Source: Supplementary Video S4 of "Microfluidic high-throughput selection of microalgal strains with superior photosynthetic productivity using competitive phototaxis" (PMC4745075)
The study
The authors use a PDMS microfluidic device to measure phototaxis (swimming steered by light) in the green alga Chlamydomonas reinhardtii, and ask whether it is related to photosynthetic efficiency in wild type and random insertional mutants.

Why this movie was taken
It compares strains in the same assay. Three panels play side by side: left, one mutant; middle, wild type (CC-125); right, another mutant, labelled PTS (phototaxis-screening). Strain labels are printed in the panels. Dark-adapted cells were first gathered in the inlet chamber; a green LED (70 µmol photons m-2 s-1) was then lit at the inlet end to evoke negative phototaxis, i.e. swimming away from the light. The view is the observation zone near the outlet chamber, where the channel, which narrows from 4 mm, is 100 µm wide, 300 µm long and 50 µm high. Images are from an inverted microscope with a digital video camera; no fluorescent marker is described. Arrivals were recorded for 30 min in the assay; the movie's playback speed is not stated, and there is no clock or scale bar. Which side of the frame faces the outlet is not stated.

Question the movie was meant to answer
How do the number and timing of cells appearing in the observation zone compare among the three strains?

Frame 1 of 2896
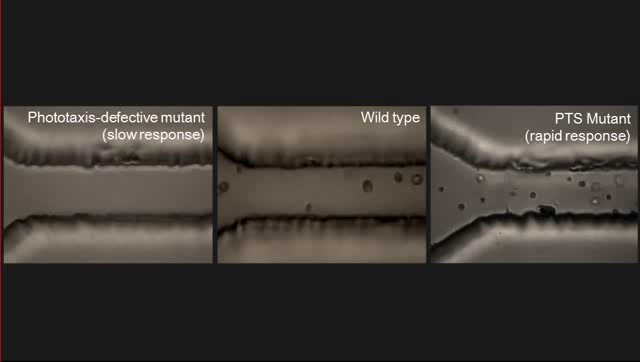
Each Chlamydomonas cell is a single, roughly 10 µm alga that pulls itself forward with two beating cilia, rotating as it swims. From other work, its eyespot lets channelrhodopsins in the overlying membrane sense light direction: rotation makes the light signal rise and fall, the resulting calcium influx alters the two cilia unequally, and the cell turns. Whether it turns toward or away from light depends partly on photosynthetic and redox state, hence the interest in linking steering to photosynthesis. Here, green light at the inlet should drive cells away, so arrivals in this narrow channel report sensing, steering and swimming speed combined.

The strains already differ. The PTS mutant has roughly fifteen cells spread through the neck and channel, wild type has about five or six, and the phototaxis-defective mutant has none visible. Blurred, ring-like cells beside sharp ones suggest that swimmers occupy different depths of the 50 µm channel. The dark clump on the PTS channel wall is not clearly a cell, so I leave it out.

One still cannot show direction or motility, and the time since light-on is unknown. The PTS lead fits faster negative phototaxis, but earlier stray cells or a denser starting population could also explain it.

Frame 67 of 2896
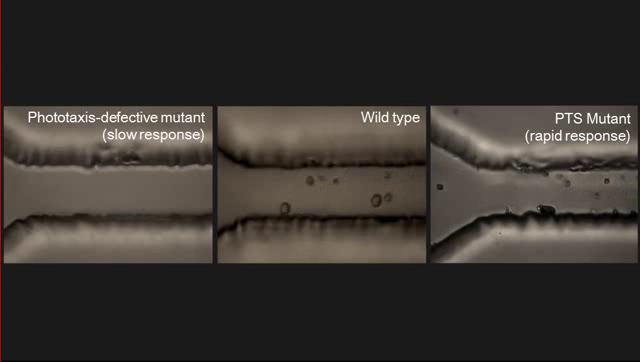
Wild-type and PTS cells are travelling through the channel rather than sitting in it, because no free cell keeps its place. In wild type, the few cells I can match tentatively move from the straight channel toward the flared neck while shifting sideways by different amounts. That suits individual ciliary swimming better than uniform flow, although residual flow could contribute. If the match is right, the flared side would be the exit, but its link to the light axis is still inferred.

Wild-type occupancy dips to about three cells, then recovers to six or seven, so arrivals are irregular. The PTS channel thins from about fifteen cells to roughly eight, with only one left in the flare. Departures therefore outpace new entries here, perhaps as a loose group passes, and this alone does not indicate weaker phototaxis. The dark PTS clump stays fixed to the wall.

The phototaxis-defective channel remains empty, consistent with poor or delayed steering, slow swimming or too few starting cells.

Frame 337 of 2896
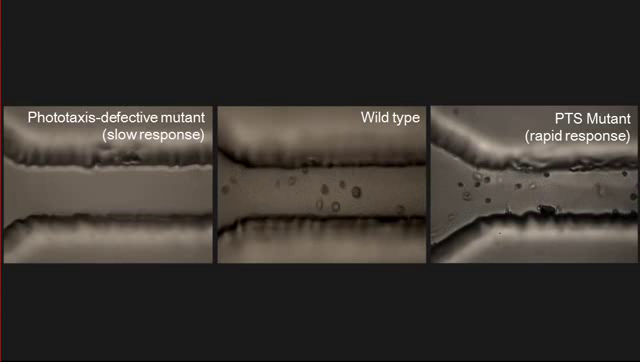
The phototaxis-defective mutant sends its first visible cell into the neck near frame 296, well behind the other strains. The cell enters at the upstream end, advances about half a channel width, then stalls near a side wall, becomes a pale ring and nearly fades by the end, probably changing depth. So at least one cell of this strain can reach the neck, but late, alone and without a steady heading.

Wild-type and PTS cells keep streaming through in irregular bursts, as expected when many cells steer independently. Wild type climbs from about six cells to twelve or more near frame 140, falls back to five or six, then returns to around ten or twelve. PTS refills from about eight cells to roughly fifteen, thins, and refills again, so its earlier thinning was a gap between groups and not a fading response.

Typical wild-type cells advance about a third of a channel width every five frames and PTS cells about a quarter, so wild-type cells clear the neck sooner if the panels share a time base. Gentle flow is still not excluded. PTS usually holds more cells, but the gap is modest, the ranges overlap, and its view includes more of the flare.

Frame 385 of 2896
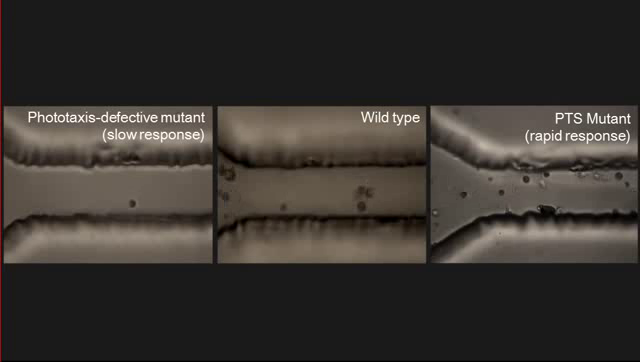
The lone phototaxis-defective cell reappears in mid-channel, so the cell that faded near the upstream end has probably travelled on at another depth. A faint trace links the two sightings, which would mean it covered more than a channel width while out of focus. Once sharp again, it moves obliquely across the channel and slightly away from the flare, covering less ground than many wild-type cells. This would fit weak directional steering, but one track cannot separate that from slow swimming, random wandering or drift.

Wild-type cells make clearer progress toward the flare. One large cell can be followed fairly confidently from mid-channel to the flare, moving quickly at first and then more slowly, while neighbours take different sideways paths. This strengthens the earlier direction reading and favours active swimming, though flow could still add to it. Several wild-type cells gather at the flare, leaving few behind them.

PTS thins from about fifteen cells to ten or twelve, still within its fluctuations and close to wild type.

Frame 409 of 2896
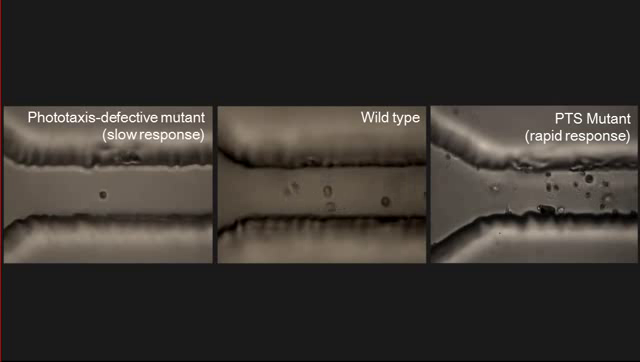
The lone phototaxis-defective cell is swimming and makes net progress toward the flare, so the slight movement away from it in my last note was not sustained. It weaves sideways, slips in and out of focus, probably by changing depth, and ends with a small backward step of about one cell diameter. This wandering favours active swimming over passive drift. Its pace overlaps that of slower wild-type and PTS cells, so a motor failure seems unlikely in this individual. If it is typical, the strain's scarcity would reflect few cells steering or setting out, but one cell cannot settle that.

Wild-type cells gathered at the flare leave, and five or six followers advance the same way at different speeds. PTS shows the same turnover: a leading group clears the flare, some cells quickly, while about ten replacements crowd the straight channel behind one large, slower cell. The shared heading supports the flare as the exit, though gentle flow could still contribute.

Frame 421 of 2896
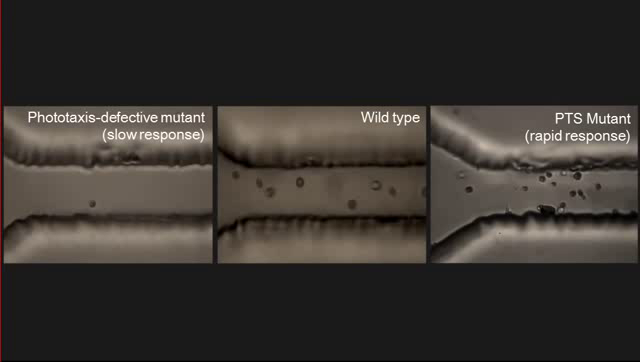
Wild-type cells all swim toward the flare, each at its own pace. The column grows from about six cells to eight as followers enter behind it. One cell near the side wall probably covers about a channel width while cutting toward mid-channel. The large one covers roughly half that, then nearly stalls lengthwise and veers sideways while its neighbours keep advancing. Flow would not readily slow just one cell, so this probably reflects steering or ciliary beating in that individual.

The lone phototaxis-defective cell first moves only sideways, toward the wall, then advances about a fifth of a channel width. That is less than any wild-type cell I can match, so I would weaken my earlier point about overlapping pace. Indirect steering or a slower stroke could explain it.

PTS holds about a dozen cells, with two in the flare. Its large cell still creeps forward, and several others bunch near it along one wall. PTS's edge therefore looks like more swimmers, not faster ones.

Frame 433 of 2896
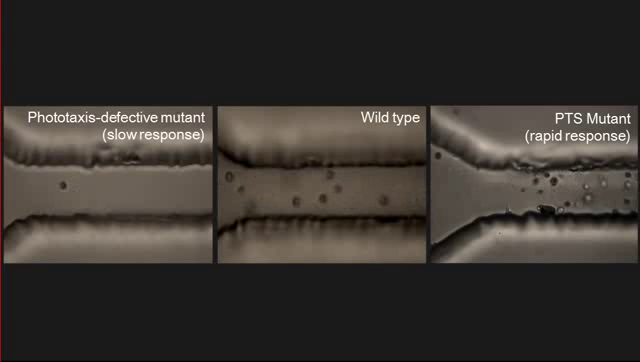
The lone phototaxis-defective cell now swims steadily toward the flare, covering about 0.6 channel widths while crossing from near the wall to mid-channel. Its tentatively matched wild-type counterparts cover about 0.6 to 1.1 widths, so it again overlaps the slower ones. My last note's doubt about its pace was too strong. Its two cilia can clearly drive sustained directed swimming, which leaves rarity of arrivals as this strain's main difference so far.

Wild type holds eight or nine cells, all still heading for the flare, and the leader leaves. One mid-channel cell probably advances and then nearly stalls lengthwise while its neighbours continue, again suggesting individual variation in beating or steering.

PTS rises from about thirteen cells to fifteen, as one leader leaves view, another nears the flare wall and followers enter behind. Its large cell advances about half a channel width, so numbers still set PTS apart more than speed.

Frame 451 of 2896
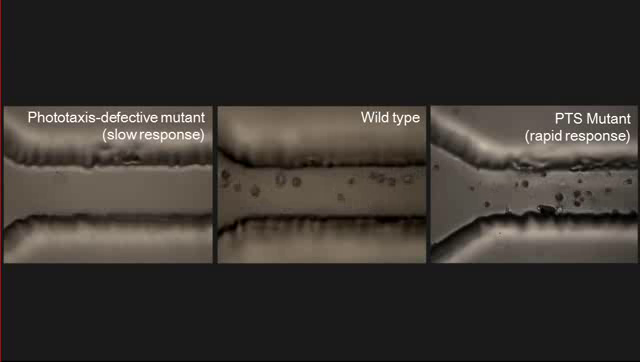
The lone phototaxis-defective cell loses its steady heading. It gains about 0.2 channel widths, veers toward a side wall, slips back slightly, and fades to a barely visible smudge. It probably changed depth, since it vanished short of the flare, and no follower appears. The directed run in my last note was therefore brief, and weak steering in this cell is plausible again.

Wild type is in another burst, rising from eight or nine cells to about twelve as a cluster enters along one wall. In the first two-thirds of the interval, two small mid-channel cells cover about one channel width and overtake two larger neighbours, which manage only about 0.2 and 0.5. Such spread favours individual swimming, although flow that varies with depth could contribute.

PTS stays near fifteen: its flare leader leaves, small cells reach the flare mouth, and the large one gains about 0.6 widths. Its lead over wild type has narrowed, so single counts separate these two strains poorly.

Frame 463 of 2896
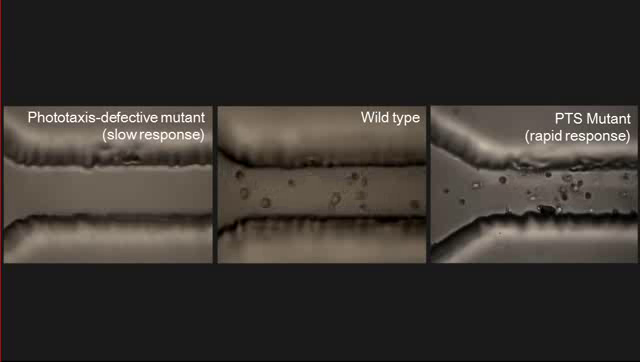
Wild-type and PTS cells keep swimming into the flare, and PTS now gives better evidence that they do so under their own power. Two PTS leaders inside the widening flare and a large cell behind them in the straight channel each advance about half a channel width. Flow should weaken where the channel widens, but the leaders do not slow, so ciliary swimming probably dominates.

One small wild-type cell, tentatively matched, covers about 1.2 channel widths, again suggesting PTS cells are not individually faster, if the panels share a playback speed. Wild-type leaders leave and occupancy slips from about twelve to ten. PTS holds near fifteen, with its flare leader gone and a loose group of six or seven in mid-channel.

The phototaxis-defective cell is no longer detectable and has no successor, so this strain's arrivals remain isolated. Whether it left by depth or direction is unresolved.

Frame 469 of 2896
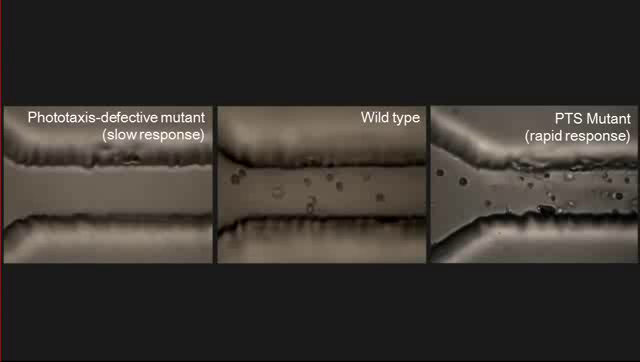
Wild-type and PTS cells keep swimming toward the flare as separate individuals. A large PTS cell, followed fairly confidently from the end of the straight channel into the flare, advances about 0.4 channel widths and then slightly more once the channel opens out. This repeats the earlier sign that ciliary beating outweighs flow. The two small PTS cells ahead of it have left, while another large cell and several small ones follow, keeping the count near fifteen.

One PTS cell near the side wall seems to hold its place while neighbours pass. It may be briefly caught or paused at the wall, unless different cells happened to occupy that spot.

Wild type stays near ten, with most matched cells advancing about 0.6 to 1.2 widths, overlapping the large PTS cell. Departing leaders have been few, but the channel behind the last follower is now empty, suggesting a gap between bursts.

The phototaxis-defective channel remains empty, so its single arrival still has no successor.

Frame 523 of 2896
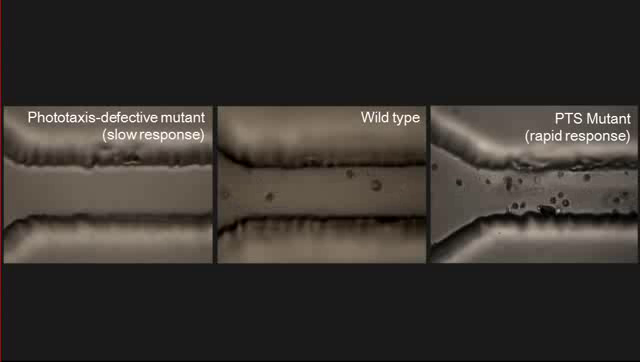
Wild-type cells have passed through the gap between bursts suspected in my last note. The group near the flare clears first, few followers replace it, and occupancy falls from about ten to four or five. Two newcomers, one large and one smaller, have entered behind and advance about 0.4 to 0.5 channel widths late in the interval, so swimmers are still arriving, only more sparsely. Uneven departure from the inlet, or different swimming speeds along the route, could produce this bunching.

PTS cells keep replacing those that leave. The flare nearly empties as its leader exits, then a loose mid-channel group advances into it, and new cells appear behind after a short thin spell. The count stays near fifteen, so PTS's lead has widened to about threefold. That fits more sustained recruitment than in wild type, though a larger starting population would look the same and earlier gaps soon refilled.

The phototaxis-defective channel stays empty, even while PTS traffic continues, leaving its one arrival isolated.

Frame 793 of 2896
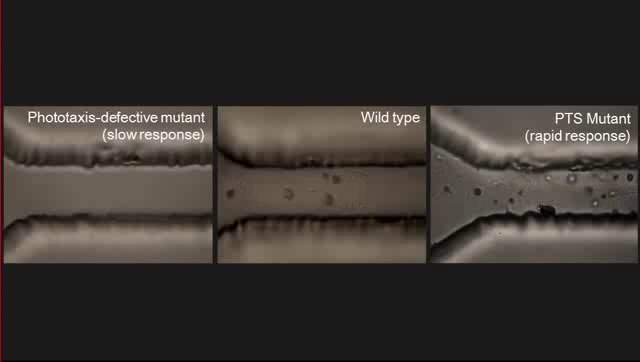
Wild-type cells still arrive in bursts, and the sparse spell from my last note deepens before it ends. Occupancy falls from four or five cells to one or two near frames 601-611 as leaders pass into the flare, then recovers to about five as newcomers spread along the channel. Recruitment had therefore slackened, not stopped. One large wild-type cell swims into mid-channel at normal pace, then stops making headway for about a hundred frames: it drifts back about half a channel width, returns, and ends beside a wall while another cell enters and passes it. A stall and slip back in one cell, while its neighbour keeps going, suggests a change in its own steering or beating rather than in flow.

PTS keeps about thirteen to twenty cells passing through, dips to eight or nine near frame 746 as its flare nearly empties, then refills to about fifteen. Several newcomers appear as bright rings beside dark, sharp neighbours, so this group probably spans several depths. PTS's lead swings from roughly twofold to more than sevenfold, so my threefold figure described one moment. Its steadier supply still fits stronger recruitment or a denser starting population.

The phototaxis-defective channel remains empty, even as the other strains refill.

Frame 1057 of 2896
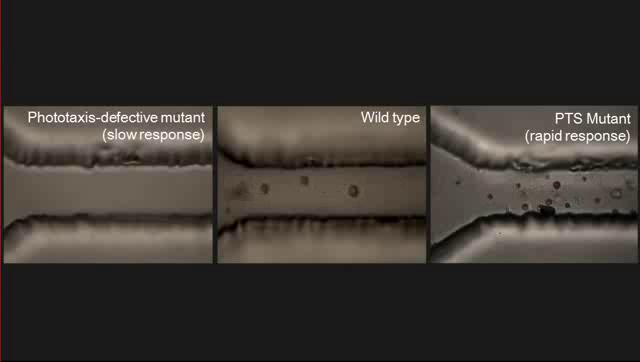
Wild-type and PTS cells keep passing through the neck, and one PTS cell now goes the wrong way. A large, sharp PTS cell stays in view from about frame 906 to 956 as it swims away from the flare near one wall, covering about 1.4 channel widths while its neighbours stream past toward the exit. Flow could not carry adjacent cells in opposite directions at similar depth, so this is probably an individual reversal, from altered steering or random reorientation.

Wild-type supply rises and falls rather than running down. Occupancy drops from about five cells to one near frame 826, climbs to eight or nine near 941-951 as a group crosses together, falls to three or four, and ends at about five with one or two blurred cells at the flare mouth. PTS climbs to about eighteen, thins to about ten as the flare nearly empties, then refills to about fourteen, including a close cluster of small cells. Its lead therefore swings from under twofold to more than tenfold. The rapid renewal suggests continuing recruitment from upstream, though a denser starting population could also sustain it.

The phototaxis-defective channel remains empty through several rounds of replacement in the other strains, so its earlier arrival was not the front of a delayed wave, at least so far.

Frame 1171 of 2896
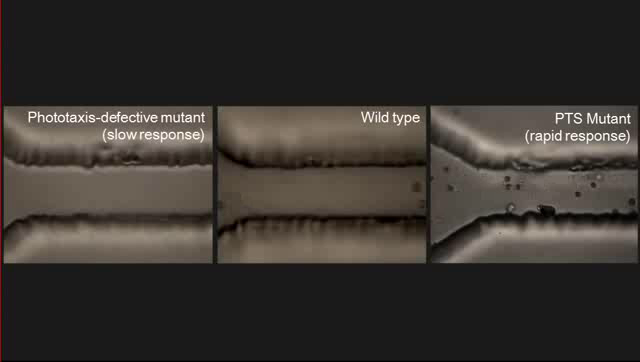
Wild-type cells pass through the neck as another distinct burst. Occupancy rises from about five cells to eight or nine, drops to two, and ends at about three, with two newcomers at the upstream end and a blurred cell at the flare. Six or seven cells bunch along one wall of the channel near frames 1091-1101, but the group is soon spread out, so they are probably independent swimmers meeting briefly rather than adhering. The channel then empties over about fifty frames as these cells reach the flare one after another with few followers, about the time a wild-type cell needs to cross. Emptying therefore looks like ordinary departure without replacement, not a sudden loss of cells.

PTS stays near twelve to fifteen, then peaks at about eighteen just as wild type empties, and falls to eleven or twelve. Its lead therefore swings from about 1.5-fold to roughly ninefold. The more continuous PTS supply persists, although stronger phototactic recruitment and a denser starting population remain indistinguishable. The phototaxis-defective channel stays empty, so its shortage of arrivals continues.

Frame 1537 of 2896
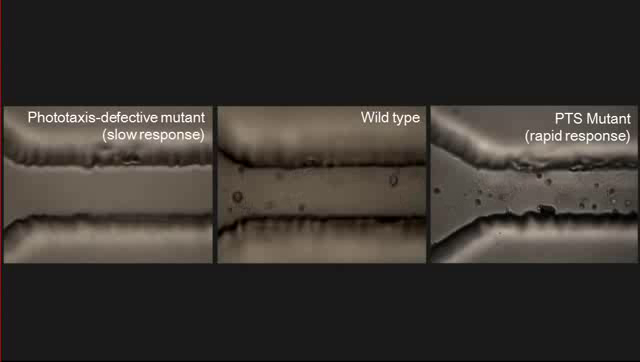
A second phototaxis-defective cell reaches the neck late in this interval and turns back. It enters at the upstream end near frame 1461, advances about half a channel width, veers to a side wall, then becomes a pale ring as it moves back out upstream by about frame 1481. This strain's supply is therefore very sparse but not exhausted, and this cell can swim but does not hold the exit heading, which fits weak steering. My earlier description of the first arrival as having no successor no longer holds.

Wild-type recruitment recovers from its lull. The channel is almost empty near frame 1241, then occupancy climbs to seven or eight as a group enters upstream, and stays around six to eight as that group spreads toward the flare. Part of this count is residence rather than supply: one cell lingers beside a wall near the flare end for about a hundred frames while others pass it.

PTS rises from about twelve cells to at least sixteen, then settles near fourteen as its flare empties and refills. Its lead shrinks to about twofold because wild type recovered, not because PTS faded. That again suggests steadier PTS supply, from either stronger phototaxis or a denser start.

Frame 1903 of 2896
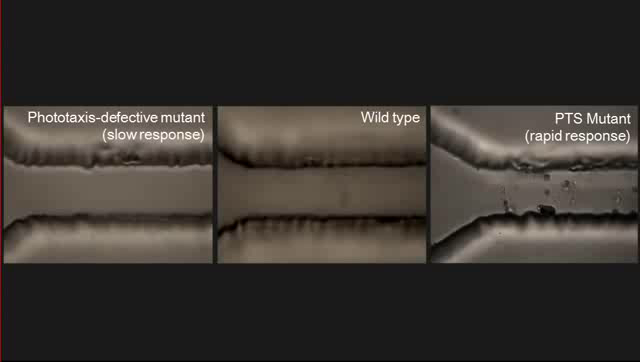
A third phototaxis-defective cell enters the neck and swims its whole length, slowly. It appears at the upstream end near frame 1706, keeps mostly near one wall while slipping in and out of focus, and leaves at the flare near frame 1861. It covers roughly 4.4 channel widths in about 155 frames, or about 0.14 widths per five frames, against about 0.36 for typical wild-type cells. The cell holds the exit heading but takes more than twice as long as wild type. Slower ciliary beating, pauses or an indirect helical path could each cause that, so late arrival in this strain may reflect weak progress as well as rare responders, although a small starting population remains possible.

Wild-type supply falls behind departures. Occupancy declines from six or seven cells to two, then to one faint, out-of-focus cell, as leaders enter the flare and few followers replace them. A very blurred body also moves about two channel widths away from the flare near frames 1801-1851, perhaps a swimmer far from the focal plane. Earlier lulls refilled, so this is not yet exhaustion.

PTS dips from about fourteen cells to eight or nine, partly recovers, and ends near ten with its flare empty. Its lead again widens mainly because wild-type recruitment lapses.

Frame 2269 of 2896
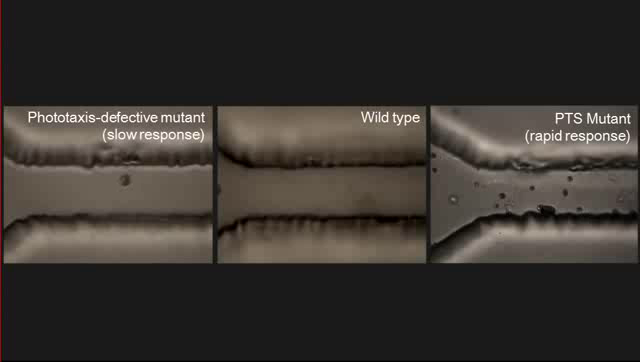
A single large phototaxis-defective cell enters the neck and wanders there for the whole interval, so one lost swimmer keeps this channel occupied and not a rise in arrivals. It enters upstream near frame 1906, reaches mid-channel by about 1956, and hardly advances for some seventy frames beside one wall. It then darts toward the flare, turns just short of it, travels about two channel widths back upstream, returns, pauses again, retreats nearly to the upstream end, and heads for the flare once more. It blurs on each retreat, so it probably changes depth as it turns. Repeated runs and reversals show working cilia without a stable heading, as weak or wavering light steering would produce. A lasting flow should not push one cell both ways.

Wild-type recruitment resumes: occupancy recovers from one faint cell to five or six, including a close group of three upstream that crosses to the flare, then falls to one or two blurred cells. One of these is a broad, blurred body near the wall creeping toward the flare far more slowly than the swimmers.

PTS rises from about ten to fifteen, with one dip, and ends near thirteen with its flare repopulated, again the steadiest supply.

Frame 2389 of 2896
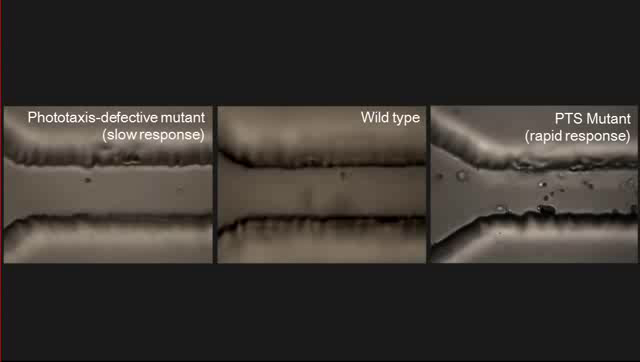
Phototaxis-defective recruitment is picking up: a second cell shares the neck for the first time. The large wanderer stalls in mid-channel for about sixty frames, then blurs and drifts out toward the flare by about frame 2370. A smaller cell has meanwhile entered upstream near frame 2316; it dawdles there for about thirty frames, then swims steadily to mid-channel at roughly 0.2 channel widths per five frames, with another small cell entering behind it. Stalled and steady swimmers within one strain suggest variable steering or beating, not uniformly weak motility, while the increase fits a delayed response.

Wild-type recruitment stays low, with at most one or two sharp swimmers at a time. The broad blurred patch creeps only about 0.4 widths overall, so it may be a slow cell near a surface, or debris; my recent counts of blurred cells may overstate arrivals. Late in the interval a second blurred body comes in from the flare and moves upstream, against the common heading. Wild type now resembles the defective strain.

PTS falls from about thirteen cells to roughly six or fewer, its deepest dip so far, then refills to about fourteen, so its steadier supply is still patchy.

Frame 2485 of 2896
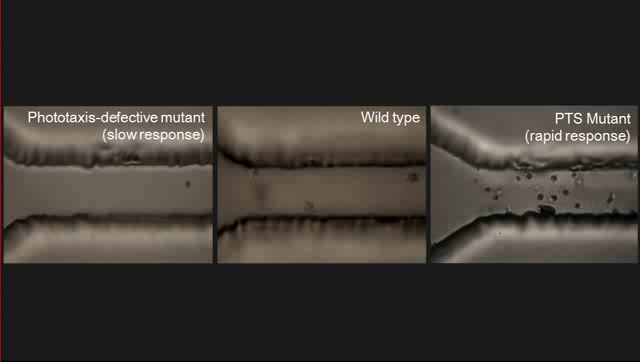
A large wild-type cell swims away from the flare, against the common heading. The blurred body that came in from the flare sharpens into a ring in mid-channel, carries on upstream, blurs again and leaves at the upstream end near frame 2460, at about half the usual wild-type pace. The track is unbroken, so this is one cell making a full reverse passage while a small wild-type cell crosses toward the flare. That argues against dominant flow and for an individual steering change, either a turn toward light or a random reorientation. The creeping blurred patch now speeds up and gains more than 1.5 widths toward the flare, so a slow or loosely attached cell seems likelier than debris.

Phototaxis-defective cells form a short procession. Three small cells share the neck near frame 2406 and swim steadily to the flare at about 0.2 channel widths per five frames, roughly half the typical wild-type pace. The channel then empties near 2470 before another appears upstream: a sustained trickle, not yet a wave.

PTS ends with about sixteen cells crowding the straight channel and an almost empty flare, so its supply remains strongest.

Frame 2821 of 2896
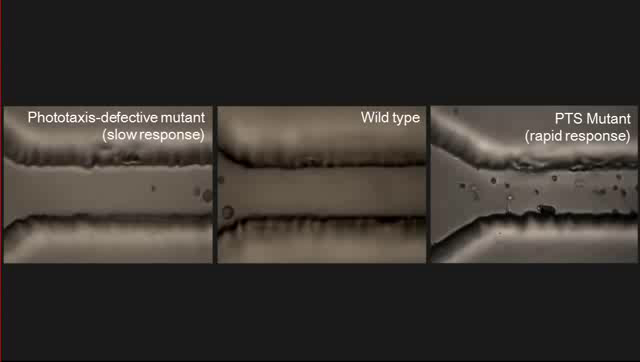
Phototaxis-defective cells now arrive as a small loose group, so the trickle in my last note has become a modest late wave. The neck goes from one cell to about six near frame 2541, stays near four or five, thins to one as they pass into the flare, then receives three more upstream; about ten cells pass in all. Most are small and take roughly a hundred frames to cross, about 0.2 channel widths per five frames, compared with about sixty for wild type. One or two stall or slip back before going on. The cells hold the exit heading better than this strain's earlier wanderers, so a delayed and slow response now fits better than a simple inability to respond, although gradual random spreading remains possible.

Wild-type supply stays at about four cells or fewer and briefly falls to none clearly visible, often below the defective strain. Its main responders have probably already passed, leaving fewer upstream, but adaptation to light could also reduce recruitment. One large cell weaves from wall to wall on its way to the flare and slows as it gets there.

PTS falls from about sixteen cells to eight or ten, then refills to about fourteen, so its recruitment continues despite sustained departures.

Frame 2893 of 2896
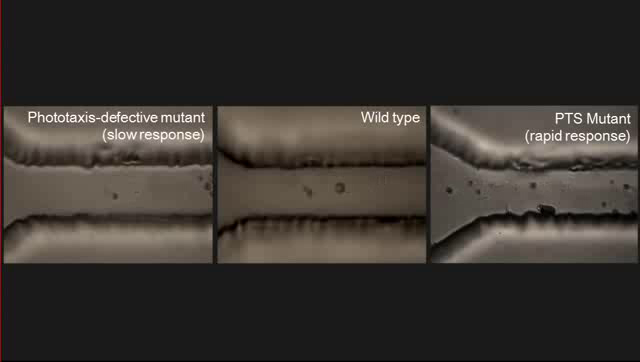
Phototaxis-defective cells keep arriving as a loose late wave, with about three to six in the neck, most crowded at the upstream end. The leader gains about 0.7 channel widths, then stalls in mid-channel and slips back slightly for the last twenty frames or so. A large cell lingers upstream and then backs out of view, while smaller ones enter. Such hesitant progress again points to slow or unsteady steering, and none of this last group reaches the flare before the end.

Wild type empties, then a large cell enters and advances at the strain's usual pace, with a paler cell appearing ahead, probably from another depth. Its supply is nearly spent but its swimmers are still capable. PTS thins from about fourteen cells to eight or nine; earlier dips refilled, but the movie ends before this one can.

Overall, PTS supplies cells most continuously from the outset, wild type arrives early in bursts and dwindles, and the defective strain comes late and sparsely. Individual speed does not explain PTS's lead, because wild-type cells usually cross fastest. The defective cells cross slowest, so slow progress as well as poor steering may delay them, although unequal starting populations remain possible.

